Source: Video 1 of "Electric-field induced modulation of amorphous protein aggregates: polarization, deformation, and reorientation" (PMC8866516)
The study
The authors make amorphous aggregates of hen egg-white lysozyme by reducing its disulfide bonds with dithiothreitol (DTT, 20 mM, pH 7.0), let them mature for at least two days, then apply a weak alternating electric field and watch the suspension by time-resolved polarized optical microscopy. There are no cells and no fluorescent label.

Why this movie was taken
It is one of three movies of samples made at different protein concentrations and exposed to the field. From the text and file order this is most likely the 4 mg/ml sample, the highest concentration filmed, but no label in the frames confirms it. The sample lies in a 1 mm gap between two transparent ITO-coated glass plates that act as electrodes, so the field runs along the viewing direction. The focal plane is just above the bottom plate. The field reported for this sample is sinusoidal, 100 Hz, 5 V/mm. Single panel; frame interval and scale are not given, and the paper does not identify the small ringed spots in the frames.

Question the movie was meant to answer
What, if anything, happens to the preformed aggregates in the focal plane over time while the field is applied?

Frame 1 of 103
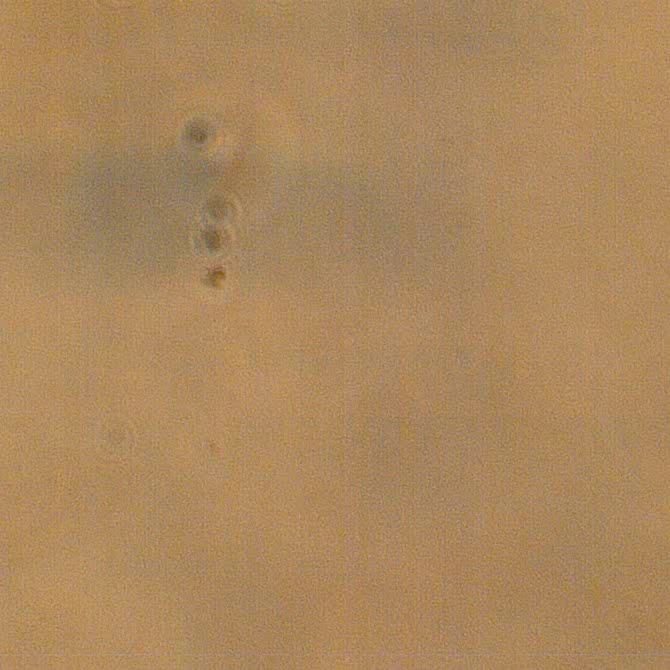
The system is a suspension of misfolded protein. Hen egg-white lysozyme is normally a compact enzyme held together by four disulfide bonds. DTT reduces these bonds, so the chains lose their native fold, expose hydrophobic residues and stick together in disordered clumps; DTT does make lysozyme aggregate unless a strong denaturant keeps the chains soluble (PMC7962454). After at least two days the clumps should be mature, held by many weak contacts rather than by the ordered cross-β stacking of amyloid. Lysozyme carries net positive charge at pH 7, so aggregate surfaces probably remain charged and surrounded by counterions.

The experiment asks whether a weak alternating field can move, gather, reshape or break up such clumps. At 100 Hz, back-and-forth electrophoretic motion should largely average out; a lasting effect would more likely need induced dipoles, field-driven flow, or changes in contacts between chains.

At this first frame only one small dark grain, just below a pair of ringed spots, lies clearly near the plane above the bottom plate; a wide, faintly ringed blur beside the spots is probably a clump at another height. The broad, soft dark patches could be uneven illumination or protein far out of focus. The ringed spots may be compact particles or dirt on a surface; whether they move with the suspension will help decide. One frame cannot show any response to the field yet.

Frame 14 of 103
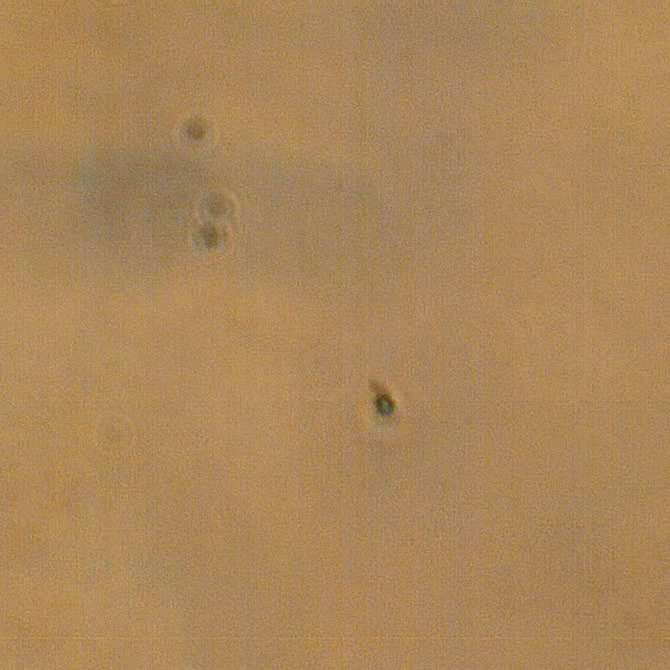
A protein clump arrives in the plane just above the bottom plate. It begins as a wide, ringed blur beside the ringed spots, travels several of its own lengths, and contracts into a compact, dense body with a short tail, so it has changed height. In this study's two other movies, bodies that land on the plate look bright and fuzzy before turning dark and sharp. This clump instead reaches focus from the dark, ringed side, so it is more likely rising than sinking. The tail turns, so the clump rotates as one piece and shows no sign of breaking up.

A smaller particle below the ringed pair first moves the same way while turning from dark to bright, then reverses and heads back past the pair, spreading into wide rings while the clump still travels outward and slows. The two came close, but contact cannot be judged. Their opposite motion rules out a stage shift or settling alone, and fits a circulating flow with outgoing and return streams at different heights.

The ringed spots stay put while these particles pass, so they are probably stuck to a surface or in the optics. The large dark patch also stays, so it is more likely uneven illumination than protein. Nothing yet ties the flow to the field.

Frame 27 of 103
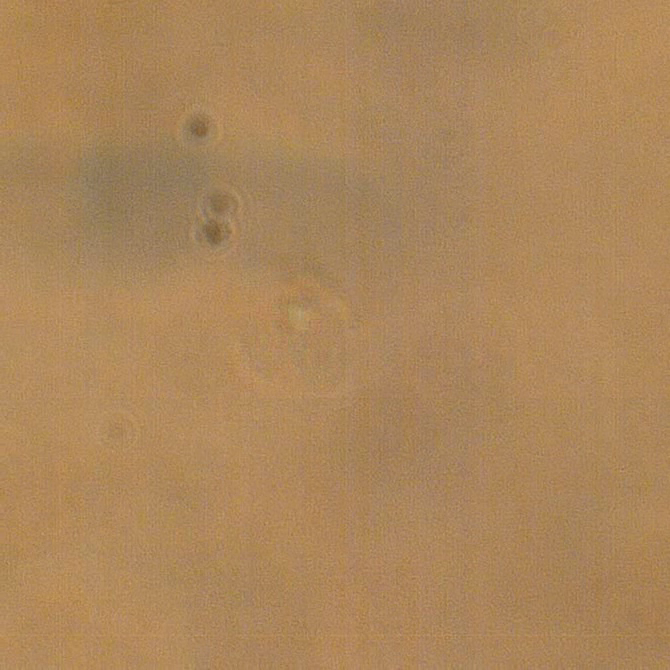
The clump leaves the focal plane again, still apparently as one body, and turns back. It nearly stops moving sideways, then heads toward the ringed pair, speeding up as it widens into faint rings around a bright centre. These are the rings expected of a compact object out of focus, so the spreading need not mean that the protein is breaking up. The centre turning from dark to bright suggests the clump passed right through the plane rather than backing out the way it came. Bright is the side from which bodies come down onto the plate in this study's other movies, so the clump is probably still rising.

Moving out on one side of focus, stalling as it crosses, then returning on the other repeats what the smaller particle did several frames earlier. This fits bodies carried up around the side of a circulating flow. Field-driven flow at the electrodes could produce such a roll, but so could heating; without a field-off control the two cannot be separated. The ringed spots remain fixed relative to one another.

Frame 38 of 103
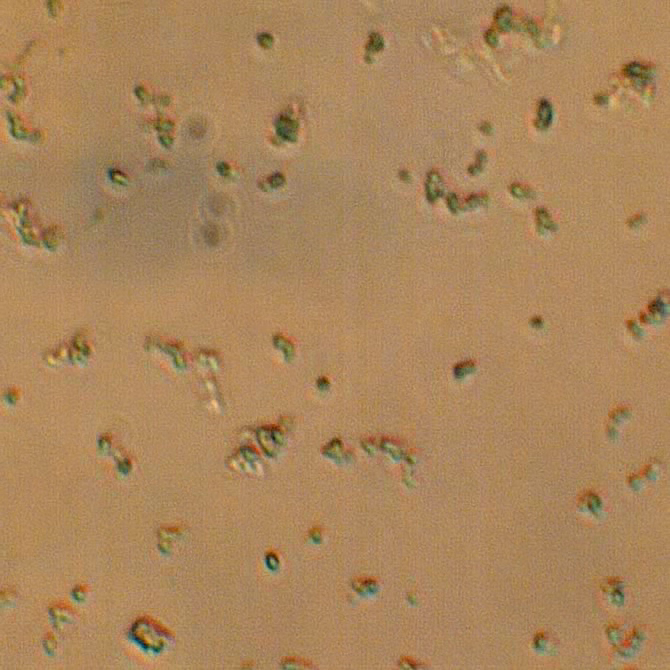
The plane now holds dozens of lysozyme aggregates, from single compact grains to short crooked chains and loose clusters, the branching, irregular forms expected when sticky unfolded protein joins without order. They cannot be shown to have formed or settled here, because the field goes from nearly empty to fully populated and sharp in a single frame, with no particles seen arriving. A refocus onto a layer of aggregates near the plate, or a cut in the recording, explains this better than settling or field-driven assembly. In this study's two other movies, aggregates of similar form lie still on the plate in just such a layer, which supports the refocus. Before the jump, the earlier clump drifted toward the ringed pair, its rings widening until it faded from view.

The ringed spots and dark patch keep their positions, though the spots look fainter, so they most likely lie in the optics rather than in the suspension. If the focus did change, the earlier plane was probably higher in the liquid than this layer. This view is the better baseline for judging any response to the field.

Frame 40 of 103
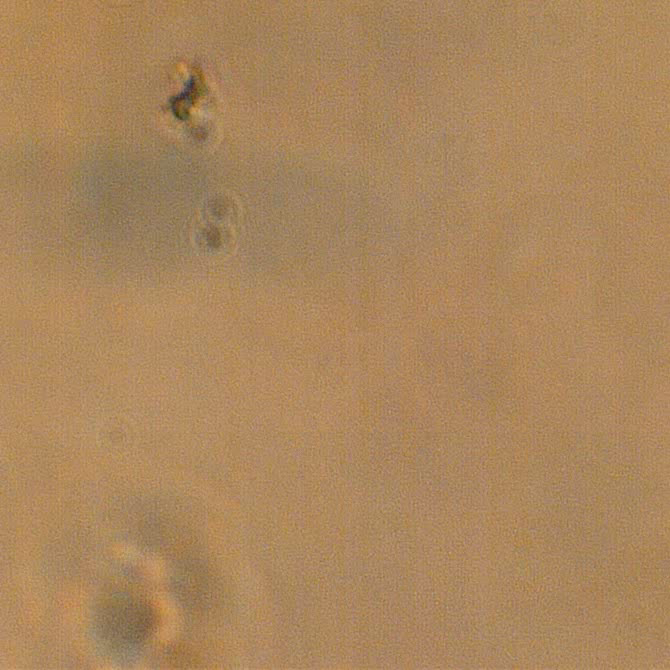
The lysozyme aggregates have not dissolved or dispersed: the dense population vanishes within a single frame, too fast and too uniformly for clumps to break up or be carried away. Just before, every aggregate kept its position and shape while its dark body turned bright-centred, a shared change that points to moving focus. The view then returns to a nearly empty plane, so a brief look at another depth is more likely than a cut.

The suspension therefore probably holds two populations: a layer of grains and chains that has settled on the bottom plate, and sparse clumps moving in the liquid above. One irregular, branched clump is now sharp beside the upper ringed spot, and another larger blurred body lies out of focus. Neither can be linked to the earlier clump. The ringed spots persist across both depths, further supporting an origin in the optics.

My proposed baseline lasts too briefly to judge any field response, unless that layer is revisited.

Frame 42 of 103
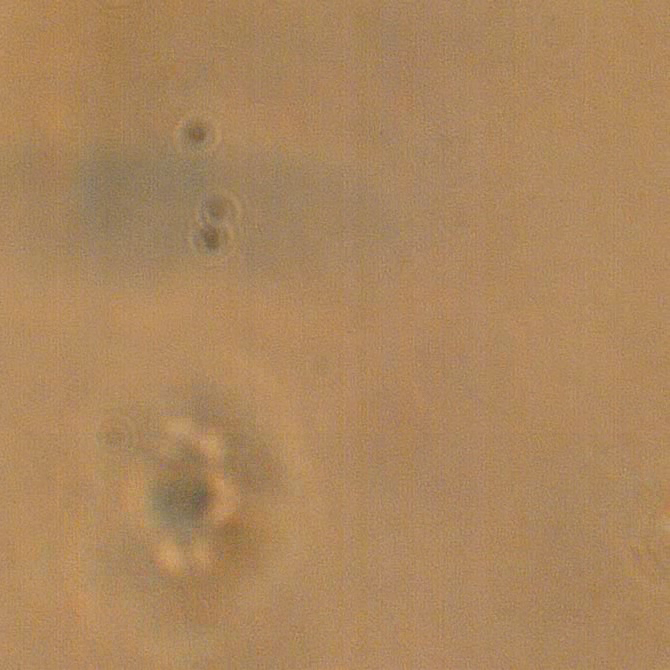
The large lysozyme aggregate behaves as one coherent body: it jumps almost its own blurred width toward the ringed pair, then moves about a third of that distance back, while the dark centre and surrounding bright lobes keep almost the same arrangement. It therefore hardly rotates, and shows no sign of shedding pieces or breaking up. Its blur changes little, so its height relative to focus is roughly steady. The lobes probably reflect how an irregular, multi-part clump bends light out of focus, and need not mean ordered, birefringent protein.

The sharp branched clump is gone after the jump. A shift equal to the large body's would have carried it out of view, so it need not have dissolved. So large a one-frame displacement, with the optical spots unmoved, suggests the stage was shifted, although a brief surge of liquid is possible. The smaller motion that follows could be flow. Stage movement does not account for the earlier circulation, because there two particles moved in opposite directions at the same time. Nothing here can yet be assigned to the field.

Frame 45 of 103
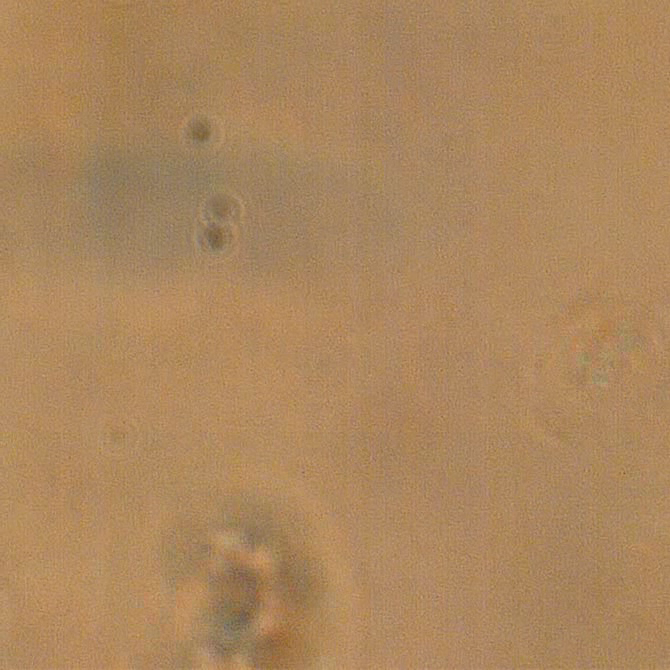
The liquid carries two lysozyme aggregates in nearly opposite directions at once. The large clump moves steadily away from the ringed pair, while a second, fainter body enters from the side and travels the other way, covering roughly half as much distance again over the three steps. A stage shift would move both together, so it cannot explain this interval; circulating flow regains support, although a stage shift remains possible for the earlier jump.

The two clumps could lie on opposite sides of a swirl, or at different heights in outgoing and return streams. Their blur suggests height is changing too: the large clump's halo tightens slightly as the second body fades and loses its crisp ring. The earlier particles also narrowed toward focus on the way out and spread into rings on the way back, so stacked streams fit better. Electrohydrodynamic flow near the electrodes could drive this, but so could heating or residual flow.

The large clump keeps its dark core and bright lobes in much the same arrangement, so it travels nearly intact without obvious tumbling or fragmentation. The faint spot it uncovers stays fixed, like the ringed ones, so it is not a shed fragment.

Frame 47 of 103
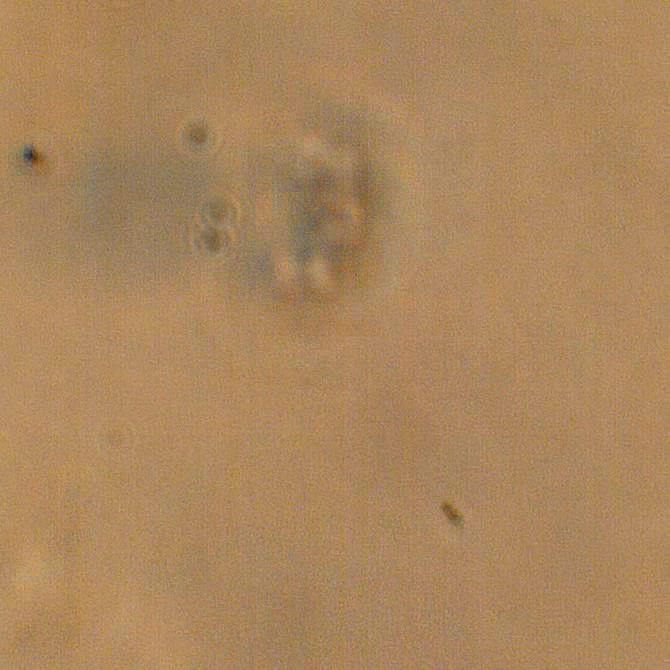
The suspension keeps circulating gently for one step, then the view jumps. At first the large lysozyme aggregate continues away from the ringed pair while the faint second body drifts the opposite way, so the counterflow persists. Within the next single frame, the aggregate leaps about two of its own blurred lengths back beside the pair. The same displacement would carry the second body out of view and bring in the two sharp grains from outside it. This fits a stage shift, probably recentring the clump, better than a surge of flow.

The returned clump keeps its dark core and bright lobes, so it has survived intact, and its previously cut-off side is now visible. The sharp grains lie in a different plane from the blurred clump. One is a short rod lying flat. With the field along the viewing direction, an aligned rod should probably stand end-on, so this single grain hints that alignment is weak. Neither grain can be called a fragment of the clump.

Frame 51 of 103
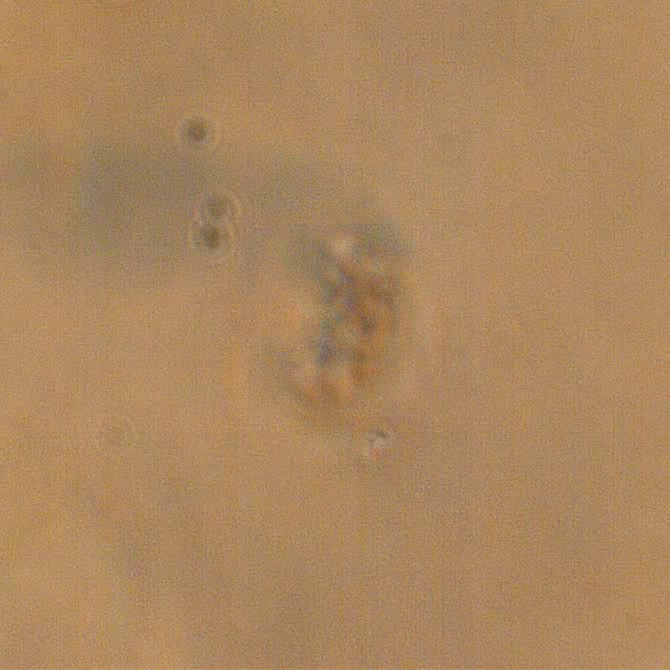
The liquid is shearing the suspension, with streams at different depths carrying lysozyme aggregates in nearly opposite directions. The large clump travels steadily past the ringed pair, and a bright blurred body near the edge moves broadly the same way before leaving. The two sharp grains, on either side of the clump, instead share one opposing drift until one exits. This fits stacked outgoing and return streams better than the in-plane swirl I also proposed. A field-driven roll could do this, as could heating.

The clump approaches focus, its halo tightening to reveal a mosaic of small lumps, as expected if smaller grains stuck together without order. The lumps keep much the same arrangement, so sharper detail need not mean compaction or breakup. The remaining grain nears the clump's edge, but contact is not shown. The grain has turned from a dark rod into a bright, ringed spot. Defocus or tilting could explain that, so my hint about weak alignment no longer holds.

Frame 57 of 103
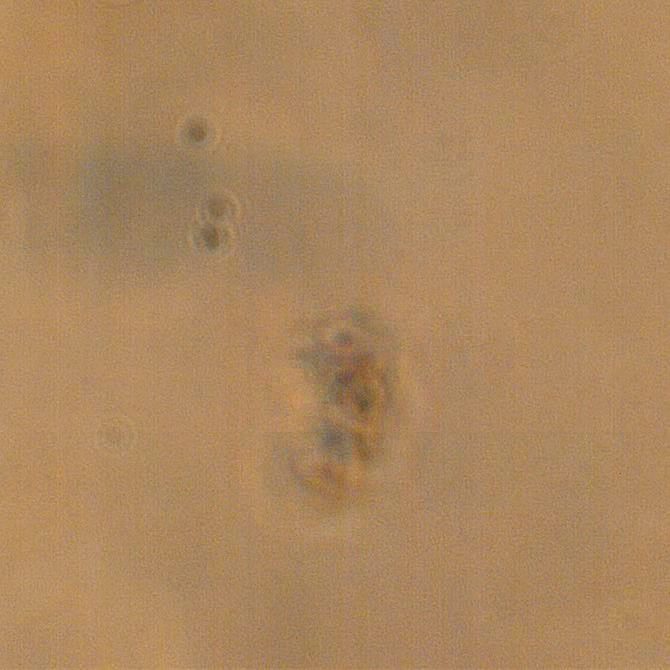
The shear between liquid layers carries a small lysozyme grain across the large clump, apparently without capture. The grain reaches the clump's leading edge as the clump moves toward it, then disappears into its outline. A bright speck next appears inside and shifts toward the trailing end while the clump travels the other way; by the last frame a dark nub projects from the side nearest the ringed pair. If these are all the same grain, it is passing above or below the clump. A grain that had stuck would ride along with it. The clump's texture makes that identification only probable, so capture is not excluded.

The clump covers nearly half its length, slowing after the first step. It keeps its length and curved outline, so there is no sign of stretching or breakup. Its halo tightens and one bright lump becomes a dark-centred ring, so the narrower, sharper outline probably reflects changing height or slight tilt, not compaction by the field.

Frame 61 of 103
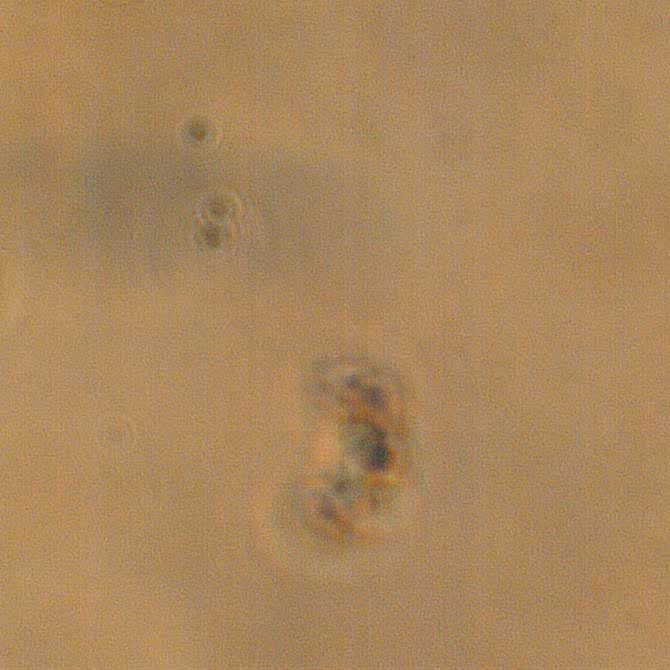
The small lysozyme grain has probably passed the large clump without being captured, which strengthens the earlier reading. As the clump moves on, a faint speck separates from its trailing side where the nub projected. The speck drifts the opposite way, and by the end extra faint rings appear beside the ringed pair, probably the same grain now far out of focus. This fits liquid streams at different heights, so the pass does not test how sticky the two surfaces are. A shed fragment is less likely, because the path continues the incoming grain's.

The clump travels about a quarter of its length, unevenly: a large first step, almost a pause, then a gradual speeding up. It stays one connected body of similar length. Its middle lump darkens steadily and the inward curve on one side becomes clearer, while some lumps shift slightly relative to one another. A slow tilt through focus explains this best, although slight bending is possible. Neither gathering nor breakup by the field is evident.

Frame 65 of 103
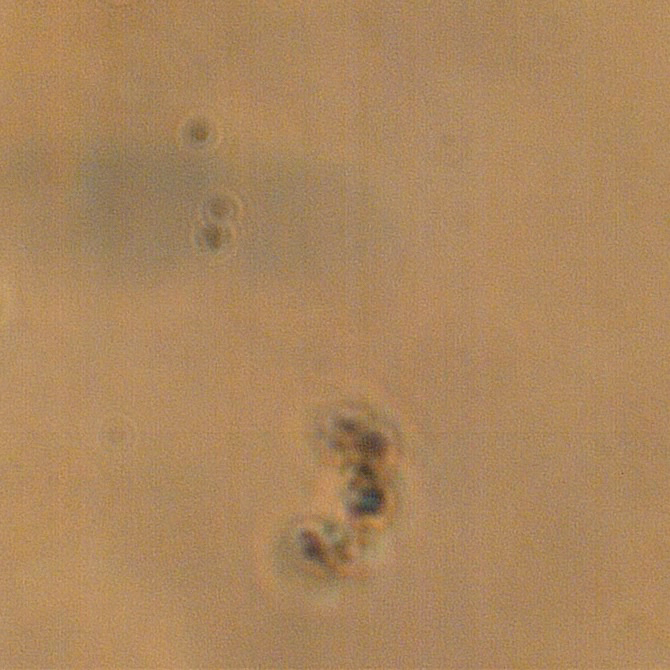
The liquid keeps carrying the large lysozyme clump away from the ringed pair while the clump turns and comes closer to focus. It advances about a quarter of its length, unevenly, with a near-pause before the last step. Its trailing end moves farther than its leading end, so the crescent leans five to nine degrees further from upright and looks slightly shorter. Shear pulling unequally on an irregular body would do this; part of the shortening is probably tilt.

The leading end changes from a diffuse ring to a dark streak, and the crescent resolves into three lumpy lobes joined by fainter material. This fits joined smaller clusters. The deeper notch need not mean the joint is failing, because changing height or a focus adjustment would also sharpen it; slight bending remains possible. The extra rings beside the pair are gone, consistent with the passing grain moving on uncaptured. No fragment separates, and neither alignment nor gathering by the field is evident.

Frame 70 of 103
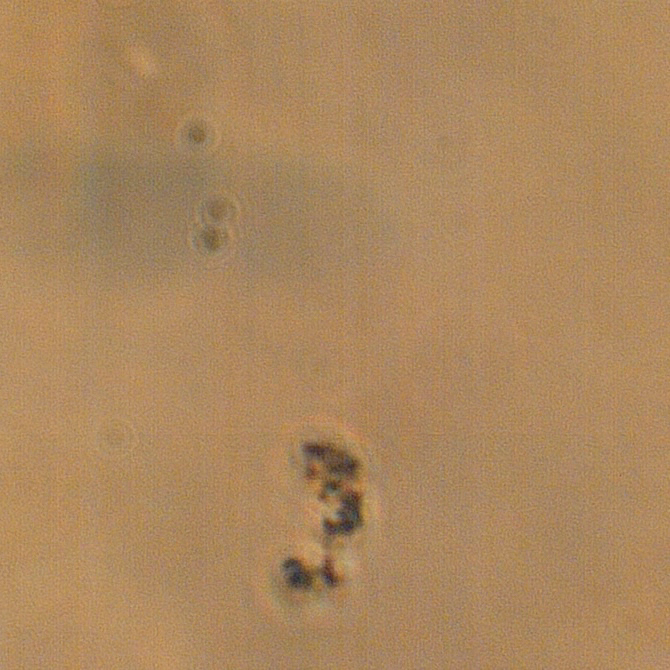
The flowing liquid keeps turning the large lysozyme clump as it carries it away from the ringed pair, and the clump is now near best focus. Most of the turn comes in the last step, when the upper and middle lobes swing sideways about twice as far as the lower one. The crescent ends six to nine degrees more upright, so it has swung back and undone most of its previous lean. Unequal drag from sheared liquid would do this, though slight flexing between the lobes cannot be excluded.

The sharper view supports the picture of joined clusters: each lobe is an open, irregular packing of grains, and a thin dark strand links the lower lobe to the rest. This is probably the weakest joint, yet it holds through the turn.

A blurred elongated body enters beyond the ringed spots and also moves away from them toward the pair, but several times faster, so it probably rides a different layer of flow. Flow and shear are evident, but they cannot be attributed to the field.

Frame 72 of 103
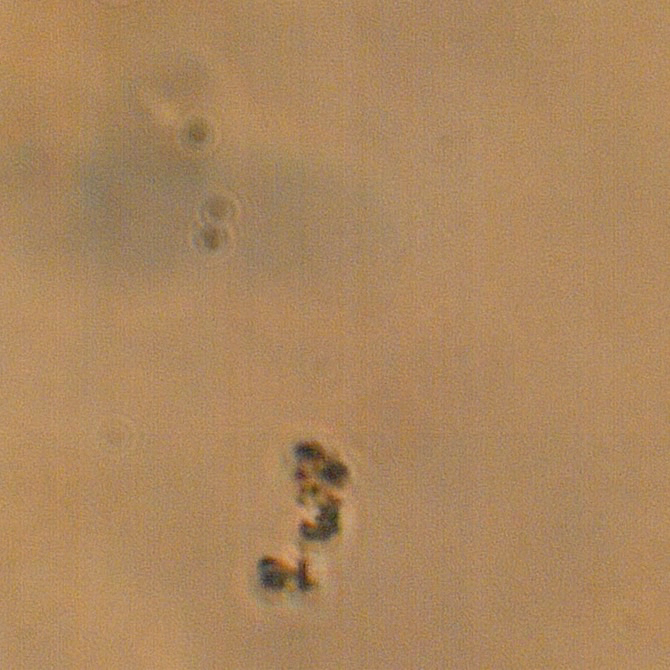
The flowing liquid now pushes the large lysozyme clump sideways at a nearly even pace, and its drift away from the ringed pair almost stops. A blurred elongated body nearing the upper ringed spot moves faster and in the opposite sideways direction, so a stage shift cannot explain both; layered or circulating flow can.

The middle and lower lobes travel about twice as far as the upper one, so the crescent leans over again by six or seven degrees, undoing much of its last turn. Alternation this quick suggests the local flow is changing, or that the clump is tilting as it rolls. Because the middle lobe keeps pace with the lower one, slight flexing below the upper lobe is also possible.

The upper lobe sharpens into separate dense grains, probably because its height has changed. The thin strand to the lower lobe still holds. The changing orientation argues against steady field alignment.

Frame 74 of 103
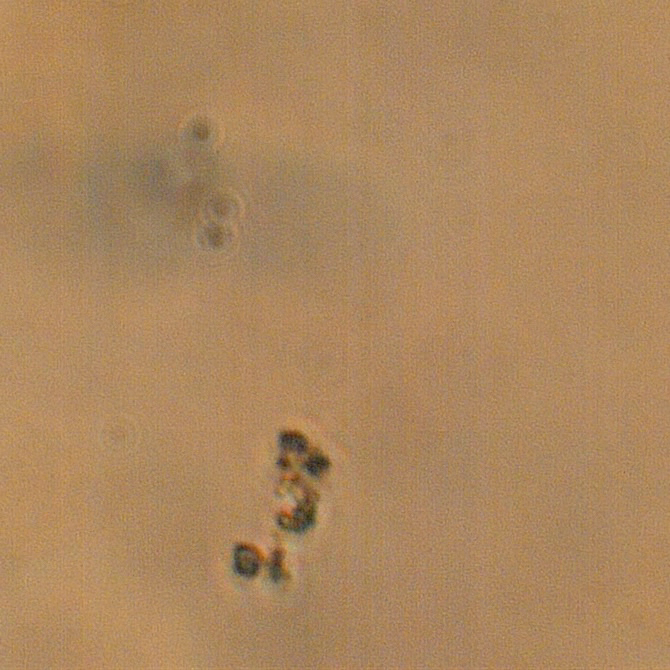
The liquid now carries the large lysozyme clump partly back toward the ringed pair, reversing its earlier drift away, while the sideways push continues. The reversal comes as the clump passes through its sharpest focus, just where the compact clump and the small particle turned earlier. This fits a body lifted around the side of a circulating flow, from the outgoing stream into the return one. The blurred elongated body is still moving outward, past the upper ringed spot toward the pair, covering roughly twice the distance and slowing in the second step. Heating could drive such a roll as well as the field.

The crescent keeps swinging in the sense it took during the last interval, by about five degrees. Nearly all of this comes in the first step, when the lower lobe travels farther than the upper; then the clump mainly slides. The upper-to-middle and middle-to-lower segments turn by similar amounts and the end-to-end length barely changes, so rigid rotation now looks likelier than the flexing I raised.

The lower lobe changes from a solid dark block to a dark rim around a paler centre, probably because its height relative to focus changed, not because it lost protein. The thin strand holds, with no fragment shed.

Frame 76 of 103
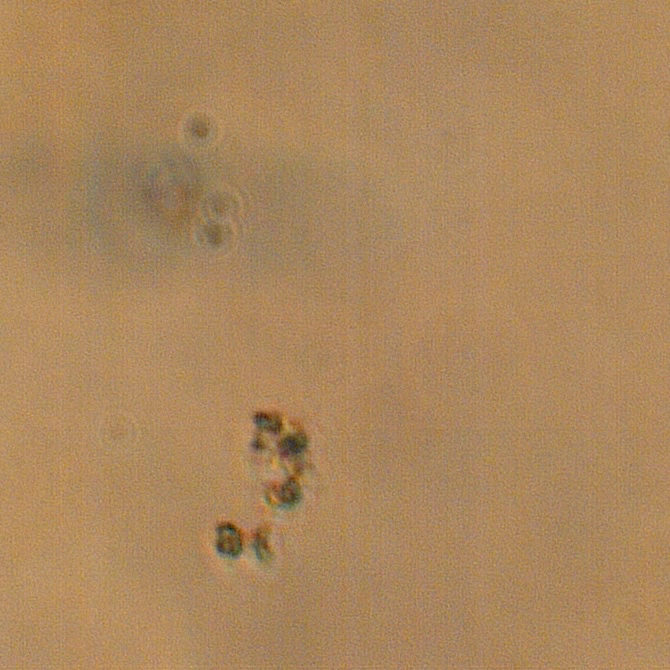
The flowing liquid carries the large lysozyme clump back toward the ringed pair, still pushing it sideways, but the clump no longer moves evenly. It mostly slides in the first step; in the second, the upper lobe swings sideways about twice as far as the middle and lower lobes. The crescent turns slightly more upright, reversing its recent swing.

The upper-to-middle segment turns by roughly ten degrees, while the middle-to-lower segment hardly turns. My preference for rigid in-plane rotation therefore does not extend to this interval: the clump is tilting, flexing between lobes, or both. The upper lobe's paler, more open centre favours some tilt.

The strand to the lower lobe is now hard to see, but the gap barely widens and both sides keep travelling together, so an unseen link probably holds.

The blurred body slips beside the pair and slows. It still opposes the clump's motion along the field of spots, but now seems to share its sideways drift, consistent with changing, layered flow of unproven origin.

